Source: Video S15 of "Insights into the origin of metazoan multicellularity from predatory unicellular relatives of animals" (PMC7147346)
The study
The authors isolated three new single-celled relatives of animals (unicellular Holozoa) from fresh water, one Syssomonas and two Pigoraptor species, and describe their cell forms, behaviour and life cycles in culture by light and electron microscopy.

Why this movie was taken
It is part of the basic description of live Pigoraptor chileana, isolated from sediment of a temporary water body in Tierra del Fuego, Chile. Clonal cultures are kept with the bodonid flagellate Parabodo caudatus, itself grown on bacteria; the movie includes a dead Parabodo cell. Flagellate P. chileana cells are roundish, 6-14 µm, with one flagellum of 8-16 µm. There is no treatment and no fluorescent marker: the paper's methods describe differential interference contrast with a 63x water-immersion objective and an analog video camera, at 22 °C, so the blue tint is not a stain. Single panel; no labels, clock or scale bar in the frames seen. The time interval and playback speed are not stated. Which object is which cell is not labelled.

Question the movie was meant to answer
How do P. chileana cells behave around a dead Parabodo cell and towards one another, and does anything change in the cells over time?

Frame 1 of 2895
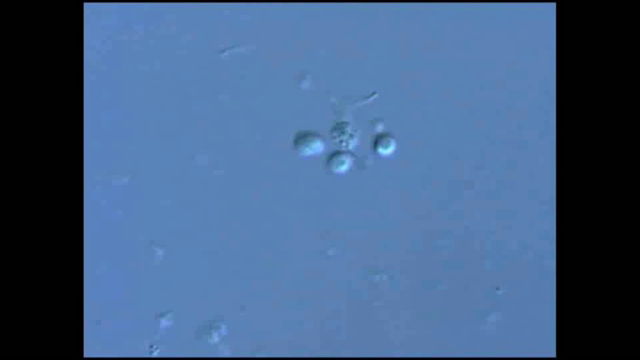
Pigoraptor chileana is a single-celled relative of animals that hunts other eukaryotes. Its flagellate is a roundish cell that swims with one flagellum, and in this culture its prey is the bodonid Parabodo caudatus, which itself eats bacteria. Descriptions of these holozoans report that a predator attaches to its prey and sucks out or engulfs the contents, and that several cells may gather on one victim, probably drawn by leaking solutes. The movie can show whether cells stay at a corpse, feed on it, or engage one another.

At the start, three smooth, rounded cells sit around one coarsely granular cell. The granular cell is probably the dead Parabodo: its contents are broken into separate grains and it lacks the even relief of its neighbours, as expected when cytoplasm breaks down. The smooth cells are probably P. chileana, with their strong, even DIC shading fitting intact, dense cytoplasm. One seems to touch the corpse, a second lies very close, and the third stands apart. No flagellum can be assigned with confidence; the rod nearby could be a bacterium. Contact alone does not establish feeding, and one frame cannot separate attraction from chance settling.

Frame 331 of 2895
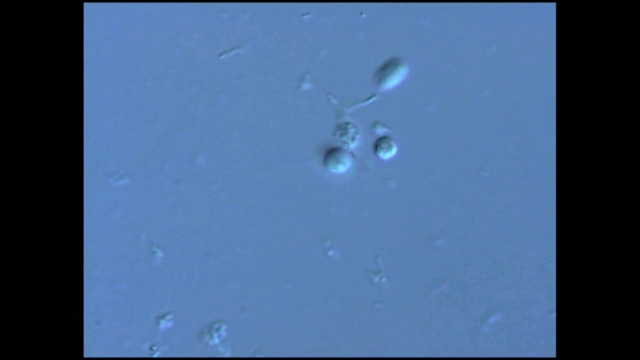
One Pigoraptor leaves the corpse but keeps circling it, while two stay put. The movie's own labels confirm the granular cell as dead Parabodo and its three smooth neighbours as P. chileana. The opening picture is held still while the labels show, so the oval cell's rest beside the corpse tells us nothing about attachment. Once motion starts it pulls away at once, loops out around the group, comes back below it and passes over the lower Pigoraptor, then becomes a blur that drifts across the group at another level. This looping by one cell, while its neighbours barely shift, points to flagellar swimming rather than drift, and repeated return fits attraction to something leaking from the corpse. A second oval cell then swims in from outside, so the cell now above the corpse is probably a newcomer.

The Pigoraptor below the corpse remains against it, but the corpse stays about 8-9 µm across and keeps its grains, so bulk feeding is not evident. The blur over this cell is cell-sized and is probably the first swimmer rather than a flagellum. The separate, rounder Pigoraptor now shows granules, perhaps food or storage vesicles, but the focal plane has also changed, so an internal change is unproven.

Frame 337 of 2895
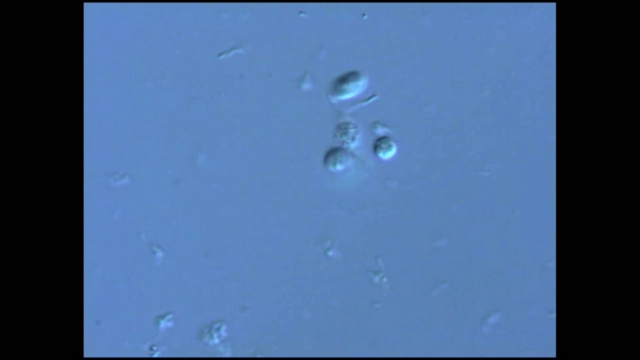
The free-swimming Pigoraptor cuts across just above the dead Parabodo and has not been shown to stop. It covers about 15 µm, roughly one body length, within five frames, passing over the tip of the rod toward the far side of the group. The corpse, the rod and the settled cells stay in place, so the swimmer was under its own power, most likely from its single flagellum, although none can be traced. Its outline also sharpens, probably because it moved into the focal plane. It makes no contact with the corpse, so this is a close pass. Leaked solutes could have steered it here, but one short stretch of path cannot separate that from chance.

The Pigoraptor below the corpse stays put, yet the faint haze over it has shifted to its outer side. The haze is as wide as a cell, so it is more likely the other swimmer moving at a different level than a beating flagellum. The corpse keeps its size and grains, with no sign of engulfment. The granules in the separate Pigoraptor persist, suggesting real contents.

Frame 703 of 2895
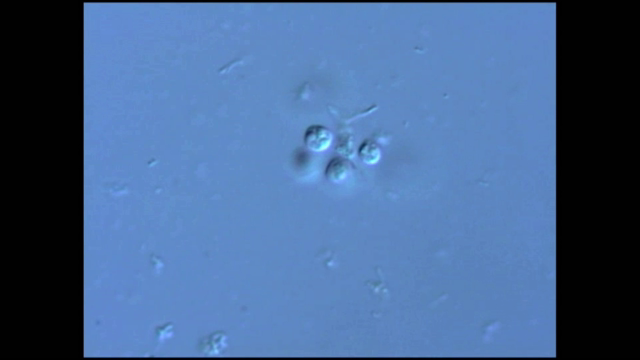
Pigoraptor cells are now gathering around the dead Parabodo. The swimmer that was crossing above it goes straight on out of focus, then up to three extra cells pass through or hover nearby, several blurred because they swim above or below the focal plane. Two oval cells come in close together, pass beneath the lower Pigoraptor and round to the other side; one stays beside the corpse and looks rounder as it settles, while another later hovers behind it. The formerly separate Pigoraptor moves about half a cell width inward, leaving its neighbouring debris behind, so three cells now closely surround the corpse. Repeated arrivals and this inward move make attraction, probably to leaked solutes, more likely than chance settling.

The corpse, unchanged in earlier notes, loses its rounded outline; its grains scatter and it narrows to about 6 µm. Continued breakdown or removal of material could explain this, but no transfer into a predator is visible. The lower Pigoraptor stays in place, and a fine straight thread stands out from its outer side through much of this time. It is probably its flagellum, since fine cell projections are reported to be extremely rare in P. chileana (PMC8061703). Granules in all three close cells may be food vacuoles or stores; focus may partly reveal them.

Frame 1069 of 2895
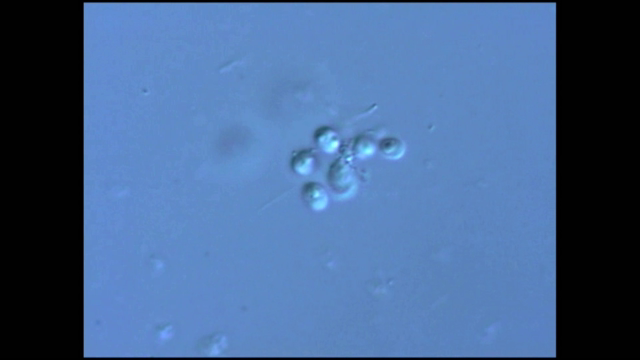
More Pigoraptor are being recruited to the dead Parabodo, and the lower one now seems physically engaged with it. That cell changes early from round to flask-shaped, its narrow end drawn toward the corpse, and it keeps a tapered shape while swimmers come and go, although a blurred object at another level, probably a cell, overlaps its outer side. The corpse dwindles to a dark sliver beside a pale strand; when focus shifts late on, bright grains still sit where the narrow end meets it, so part of the apparent loss is optical. Together these fit feeding on its contents, but overlap hides the junction and no grains are seen entering, so breakdown or the predator merely stretching along the remains is still possible.

One newcomer settles on the outer side and edges inward. The short, fine thread between it and its neighbour was already on that neighbour before the newcomer came, so it is probably the neighbour's own flagellum rather than a link made by contact. Later oval swimmers arrive; two join the rim while others pass by, leaving six cells clustered. Repeated recruitment strengthens the case for attraction, probably to leaked solutes. The long, fine line beyond the group begins at the lower Pigoraptor's outer side and is probably its flagellum. No cells have visibly fused, and the late softening of granules reflects refocusing.

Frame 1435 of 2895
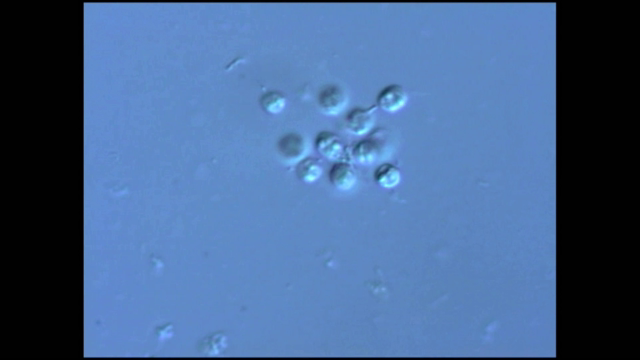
Pigoraptor recruitment continues, although the cluster is dynamic: about ten cells now gather, up from six, because arrivals outpace departures. Four inner cells hold their places around the dead Parabodo, while the two at the rim do not. One slides along the edge and is lost out of focus; the other glides under the group to the opposite side, where it crosses a newcomer without either stopping, and one of these two settles there. Rim cells therefore seem to search along the group's edge rather than simply join or leave. Further newcomers swim in; several settle and become rounder, while others hover out of focus. Cells keep coming although the corpse shows only as a few grains and a strand, so leaked solutes probably still attract them; cues from feeding neighbours are another possibility.

The lower Pigoraptor, earlier flask-shaped, becomes round again by mid-interval and stays next to the remains. It may have finished a feeding stretch, but the change comes with a shift of focus, so overlap could account for much of that shape. The remnant shrinks little further, and no grain is seen entering a cell.

One newcomer settles against the rod, and another stops at its far end. This looks like a bridge, but the rod was there before either cell, so it is no evidence of fusion.

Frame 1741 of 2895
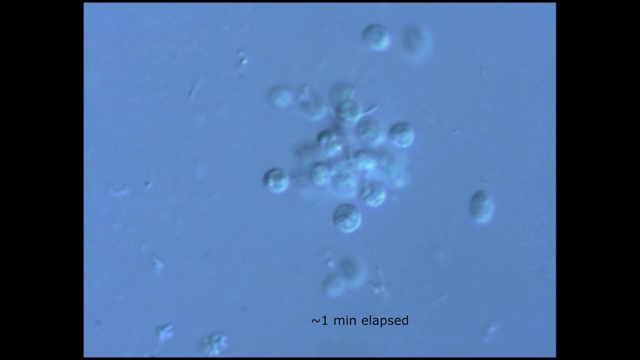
Pigoraptor cells keep accumulating around the Parabodo remains, and the aggregate is now becoming layered. The inner cells hold their places while swimmers circle and cross above or below them; shortly before the label, about eight focused cells and several blurred ones are present. The oval cell at the far end of the rod moves along the rim, then is lost from its place, confirming that the rod did not link it to its neighbour. A long thread seen at that side is probably a flagellum.

Between the inner cells, a clump of grains and short strands becomes clearer as the focus shifts. The corpse was therefore less depleted than I suggested; this persistent debris could still be leaking attractants, and no grain is seen entering a cell.

The "~1 min elapsed" label probably marks skipped time, and the translucent, overlapping cells suggest two scenes blending. More cells surround the cluster, but their number is unreliable here, and their overlap is no evidence of fusion.

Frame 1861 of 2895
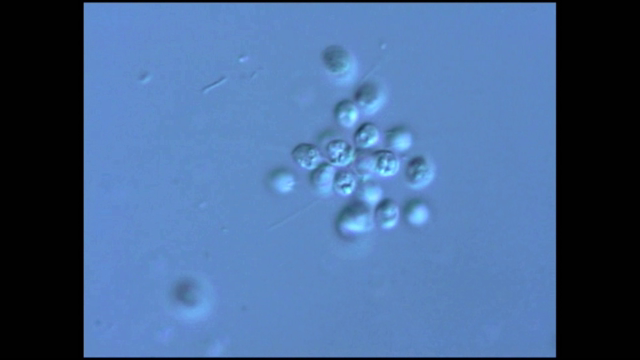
After the skipped minute, Pigoraptor has built a true three-dimensional aggregate, and recruitment is still running. Once the scene blend clears, about a dozen separate cells surround the Parabodo site. Oval swimmers keep coming, and several on the lower right move inward and take up rim positions, bringing the group to roughly sixteen. Inner and early rim cells barely shift, so newcomers pack around established neighbours. Little recognisable corpse shows at the centre, so leaked solutes may now be joined by cues from, or adhesion to, other cells.

As focus changes, several inner cells sharpen while rim cells and background debris blur, so the inner cells sit at another level. Their coarse granules may be food vacuoles, but focus alone could reveal them. Fine straight threads pointing outward are probably flagella, held fairly still. The leftmost cell shows a short process toward the group, possibly a contact projection. The large lobed lower body is probably a swimmer overlapping a settled cell; fusion is not shown.

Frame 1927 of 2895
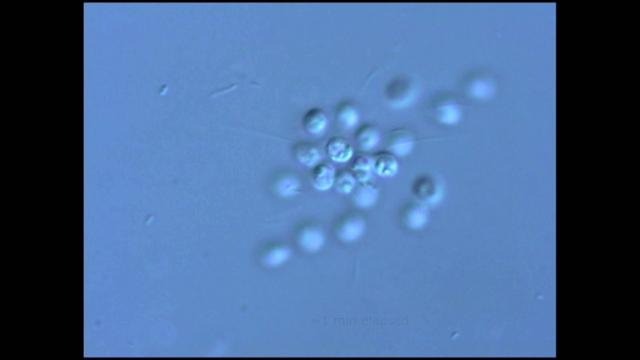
Pigoraptor recruitment is now widening a loose rim around a stable core: about twenty cells lie in and around the cluster, up from roughly sixteen. The inner cells barely move while swimmers pass or stop beside them. One swimmer from well outside approaches, changes from a dark to a bright blur, then slows near the lower rim, where another curves in to complete a row of three. Since out-of-focus rim cells are also bright, newcomers probably swim at one level and settle at another, perhaps on the substrate, leaving the core raised.

The large lobed body resolves into a single rim cell once the swimmer passes, confirming overlap rather than fusion.

Fine threads extend outward from opposite sides and hold nearly the same line, consistent with quiet flagella. Pigoraptor flagella are described as posterior, so these cells may have stopped head-first toward the centre. With little corpse visible, neighbours' cues or adhesion probably help retain cells, but residual leakage remains possible.

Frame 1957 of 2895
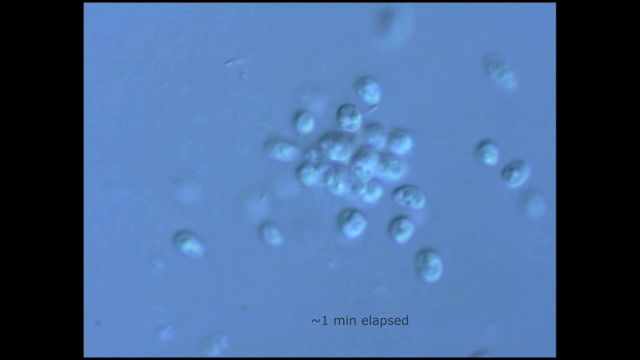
Before the movie skips another minute or so, two Pigoraptor swimmers meet residents with different outcomes: one stops at the core while another passes on. The upper swimmer drops into focus, moves inward and comes to rest against the core's upper edge, partly overlapping a resident, although the scene fades too soon afterwards to show whether it stays. The one beside the lower rim crosses over a settled cell and swims away, leaving that cell in place. So brief overlap does not trap a swimmer; retention probably needs a suitable approach, firmer adhesion or a stronger local cue. The core cells stay put throughout.

The label then returns as the next scene blends in. More focused Pigoraptor now surround a tight centre, with others scattered well outside, so gathering probably continued, but ghosted cells and a likely focus change make counting unsafe. Distinct granules appear even in cells away from the centre, which weakens my suggestion that granules in inner cells reflect feeding here; they may be stores or earlier meals. The crowded, translucent overlaps do not show fusion.

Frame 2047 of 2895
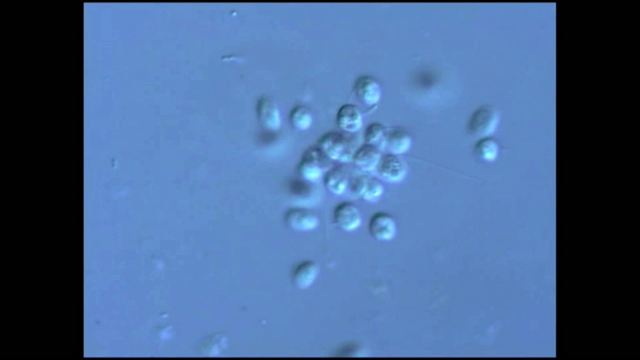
Pigoraptor has reached a turnover state: a settled core persists while swimmers keep visiting its edge without adding to it. Once the scene blend clears, about eleven tightly packed cells hold the same arrangement throughout, as do the two beside the rod above them and an isolated cell well outside. At the lower edges, by contrast, oval swimmers arrive, linger and leave, and the lower-right group falls from three cells to one. Attraction therefore still works, but retention seems weaker away from the core, perhaps because neighbour contact, and so adhesion, is limited there. I earlier treated such rim positions as steady growth, but many look temporary.

Most residents look round and visitors oval, which may reflect settling, or simply orientation. The long thread from the core's outer side swings from nearly level to oblique, so this probable flagellum is not wholly still; another, below the core, keeps its line. Core cells press together but mostly keep separate outlines, so contact is clear and fusion is not shown.

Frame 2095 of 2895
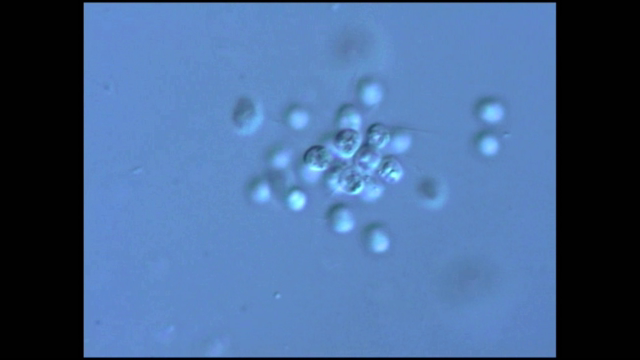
The Pigoraptor core is at least two cells deep, and swimmers still visit its edge. As the focal plane moves through the group, about six granular cells sharpen in the core while their neighbours and the settled rim cells blur together into bright discs. The core is barely rearranged, so this change is optical, but it supports the earlier idea of a raised core whose upper cells probably adhere to other cells rather than to the substrate. Their outlines stay separate, with no fusion.

Below the core, a swimmer stops over a settled cell, comes into sharp focus, then leaves the resident in place. Another pauses beside the upper cells and moves off. On the left edge several swimmers collect, and three end as rounder, bright blurs at about the rim cells' level; they may be settling.

The long thread on the core's outer side goes on turning slowly, only a few degrees over this interval, then fades as focus leaves it. A second, level thread comes into view from another cell farther along the same side, and the two are briefly visible together. At least two held cells therefore point straight, slow-moving flagella outward, which fits cells anchored by the opposite end and not swimming.

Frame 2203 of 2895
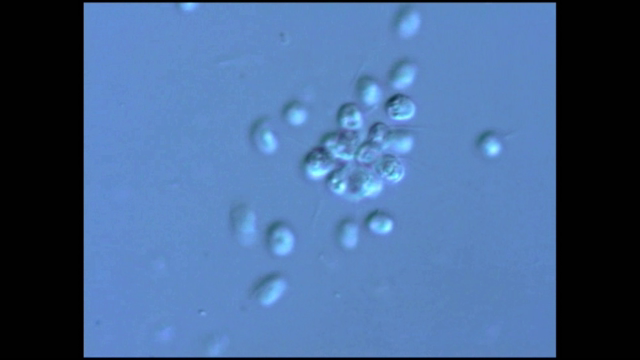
The Pigoraptor core stays anchored while the surrounding cells keep exchanging, so attraction still exceeds lasting retention. Swimmers repeatedly stop, shift and leave around the core. A granular one halts against its outer side for a while, then pulls away, and the isolated pair breaks up when one member swims off. The left-edge cells I thought might be settling did not hold their places, so those were visits. Several oval cells loiter a few cell widths below, and others form a loose row above, probably still within range of a diffusible cue but without firm adhesion.

A long thread extends outward from the core's lower edge and slowly changes angle, probably the flagellum of a held cell. The remaining isolated cell finally shows one too, pointing away from the core.

At the end, lower cells sharpen as the upper ones blur over them, supporting a layered core. Their apparent merging follows this focus change, so fusion is still not shown.

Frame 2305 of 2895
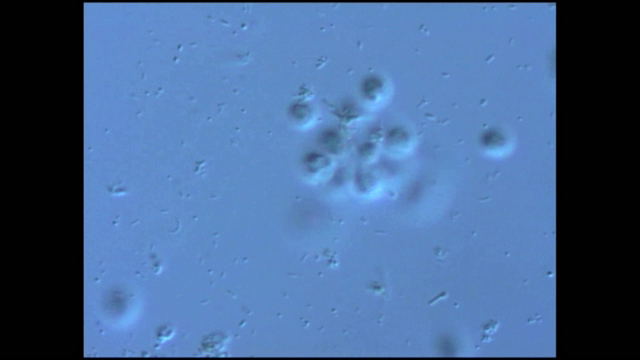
The Pigoraptor core is organised as a rosette around a shared centre, which fits cells held at a common food remnant better than cells simply adhering at random. As focus descends below the upper layer, the apparently merged lower mass resolves into separate cells, at least one tapering inward, with pale strands between them. The strands could be Parabodo remains, fine cell projections or flagella; no contents are seen passing along them, so feeding remains probable rather than shown.

The core cells hold their places while swimmers keep turning over at the edge. One oval cell lingers just below the core, shifting and turning, while another beside it leaves.

Finally, focus reaches a carpet of bacteria, probably on the substrate, and every Pigoraptor blurs. The rim and isolated cells were sharp just before this, so they probably rest there, with the upper core cells stacked above. The rod beside the upper cells belongs to a star-shaped cluster near this level, confirming debris or bacteria rather than a cell bridge.

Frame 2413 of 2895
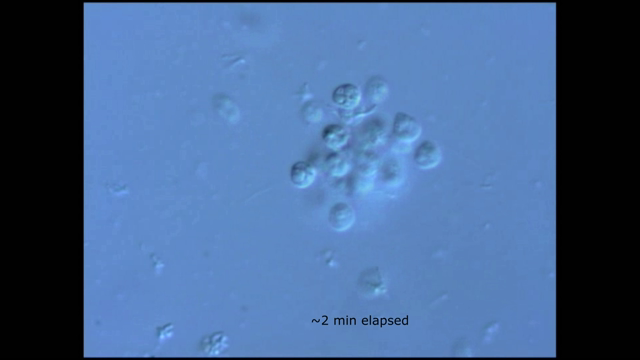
The Pigoraptor rosette stays locked in place while cells outside it come and go, so firm retention still depends on the shared centre. With focus back on the cells, the core keeps its arrangement around a pale central strand, with cells tapering toward it. This fits attachment to a common Parabodo remnant, although contact between cell projections is possible and no material is seen moving inward.

The long-settled isolated cell is joined by swimmers, then leaves its place before the scene changes. Its rounded, stationary state was therefore probably a reversible pause. An oval visitor touches the core's lower edge and is gone soon after, while another reaches the left edge, so contact with residents alone does not ensure capture. A fine thread from the core's outer side holds nearly the same line, consistent with a quiet flagellum pointing outward.

The "~2 min elapsed" label marks another jump. The translucent cells and apparently rearranged rim come from blended scenes, so neither growth nor fusion can be judged yet.

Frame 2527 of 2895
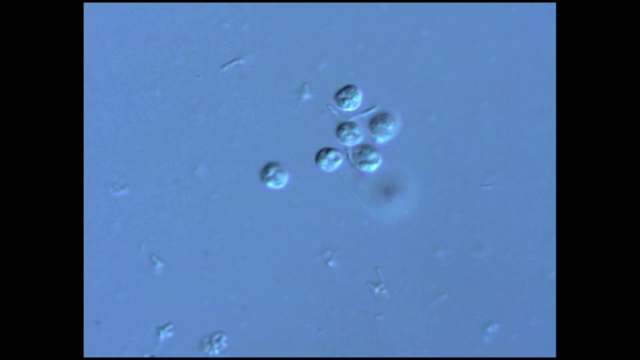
Pigoraptor recruitment has passed its peak, and the aggregate is breaking up. After the two-minute skip, the group shows about a dozen stacked cells at several levels, so it had stopped growing. The rounded cell at its lower edge then pulls away, turns oval as it swims out past the group and does not come back. Rounding is therefore a reversible settled state, and leaving does not require division or a visible change in size.

By the end, only about six focused cells and one far out of focus remain. Much of that loss is hidden by an unlabelled blend of scenes late in the interval: cells at the near and far edges turn translucent and vanish together while others appear double, so the dispersal rate is unknown. Refocusing alone would leave more blurred cells visible.

Two remaining cells flank a short strand, perhaps Parabodo residue, and a fine thread, probably a flagellum, extends below them. Exhausted food and fading attractants could explain the dispersal, though satiation is possible. The cells separate as individuals, which argues against the aggregate having fused as a whole; fusion of particular pairs is not excluded.

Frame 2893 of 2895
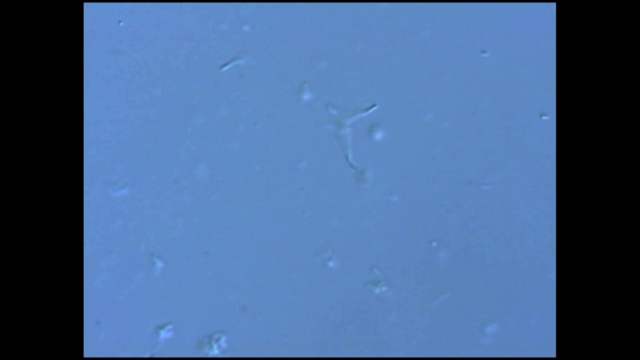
The Pigoraptor aggregate now disperses completely, probably because the dead Parabodo no longer provides food or an attractive cue. The cell standing apart swims off first, then five focused cells drop to four, three, two and one. Two of these losses fall in blends between scenes, where cells fade out, but the rest are seen directly: the top cell turns from round to oval as it swims off, another drifts away from the strand and out of the field, and the last creeps around the old centre before it lifts out of focus and leaves. None leaves behind an enlarged product, so the gathering was reversible and lasting fusion is unlikely. The settled bacteria and debris are in view at the end, so focus alone does not explain the empty site.

No newcomers replace the leavers. One oval swimmer crosses the field without turning toward the remaining cells; whether it had fed here or was passing is unknown. Satiation could send fed cells away, but hungry swimmers should still be drawn in, so a fading cue fits better. No recognisable granular corpse remains, consistent with consumption or breakdown, although uptake was never seen directly.

The remaining branched strand includes the old rod, so some central "strands" I suggested might be cell projections or flagella were probably this persistent debris or bacteria.

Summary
Pigoraptor chileana behaves here as a swimming scavenger that gathers, temporarily and as separate cells, at a dead Parabodo. At frame 1, three smooth Pigoraptor lie around one granular corpse about 9 µm across. One soon leaves but circles back over the group, and swimmers then arrive in succession: three cells closely surround the corpse by frame 703 and six by frame 1069, when one is flask-shaped toward the shrinking remains. Arrivals outpace departures, reaching about ten cells by frame 1435 and about twenty by frame 1927. Solutes leaking from the corpse probably attract them, perhaps joined by cues from feeding neighbours.

From about frame 2047 a stacked, rosette-like core holds its arrangement while visitors at the edge come and go, so attraction and retention are separate steps. The group has shrunk by frame 2527, and by frame 2893 every Pigoraptor and recognisable corpse has gone, leaving debris and the old rod. Fading food or cue best explains this. Labels mark skips of about one, one and two minutes, the labelled opening is a still, and unlabelled blends hide part of the dispersal, so rates cannot be given. A companion movie of P. vietnamica at a dead Parabodo shows the same gathering and thinning out, and both species are reported to feed jointly and form easily disintegrating aggregates (PMC8061703).

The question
The movie answers partly. It clearly shows Pigoraptor gathering around a dead Parabodo (frames 1, 1069 and 1927), forming a stable core with exchanging visitors (2047–2203), then dispersing (2527–2893). Toward one another, the cells pack closely without any sign of attack, and swimmers cross residents and each other without being held. Fusion is not shown: merged outlines came with overlap or refocusing and often resolved into single cells. Individual cells change reversibly: oval swimmers become rounder when settled, and a rounded cell followed after about frame 2461 turns oval again as it leaves. One cell takes a flask shape, though focus and overlap contribute. Granules become more evident, but focus contributes there too. Feeding is probable, since the corpse breaks up and dwindles, but no material was seen entering a cell.

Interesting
1. Retention depends on place. Core cells stay while rim visitors leave or slide along the edge, even after touching residents. Firm attachment may require the food remnant rather than neighbours. I am fairly confident of the pattern, less of the cause. Offer beads releasing Parabodo lysate, with and without attached prey debris, and measure dwell times.

2. Dispersal occurs without replacement. Late in the movie no newcomers follow the leavers, and one swimmer crosses the field without turning in (frames 2616–2656), which suggests a fading cue rather than satiation alone. Confidence is moderate because of blends between scenes and unknown local cell supply. Record uncut, then add fresh lysate or a new corpse at the same site and see whether swimmers return.

3. Settled cells hold thin threads pointing outward (frames 1927 and 2203), probably flagella that are not beating to swim: one turns by only about 18° over some 100 frames (1981–2081). Some cells also taper inward, so Pigoraptor may attach by its front end and stop beating to feed. Confidence is low to moderate. High-speed imaging with labelled flagella, plus fluorescently labelled prey contents, would test both flagellar arrest and uptake.

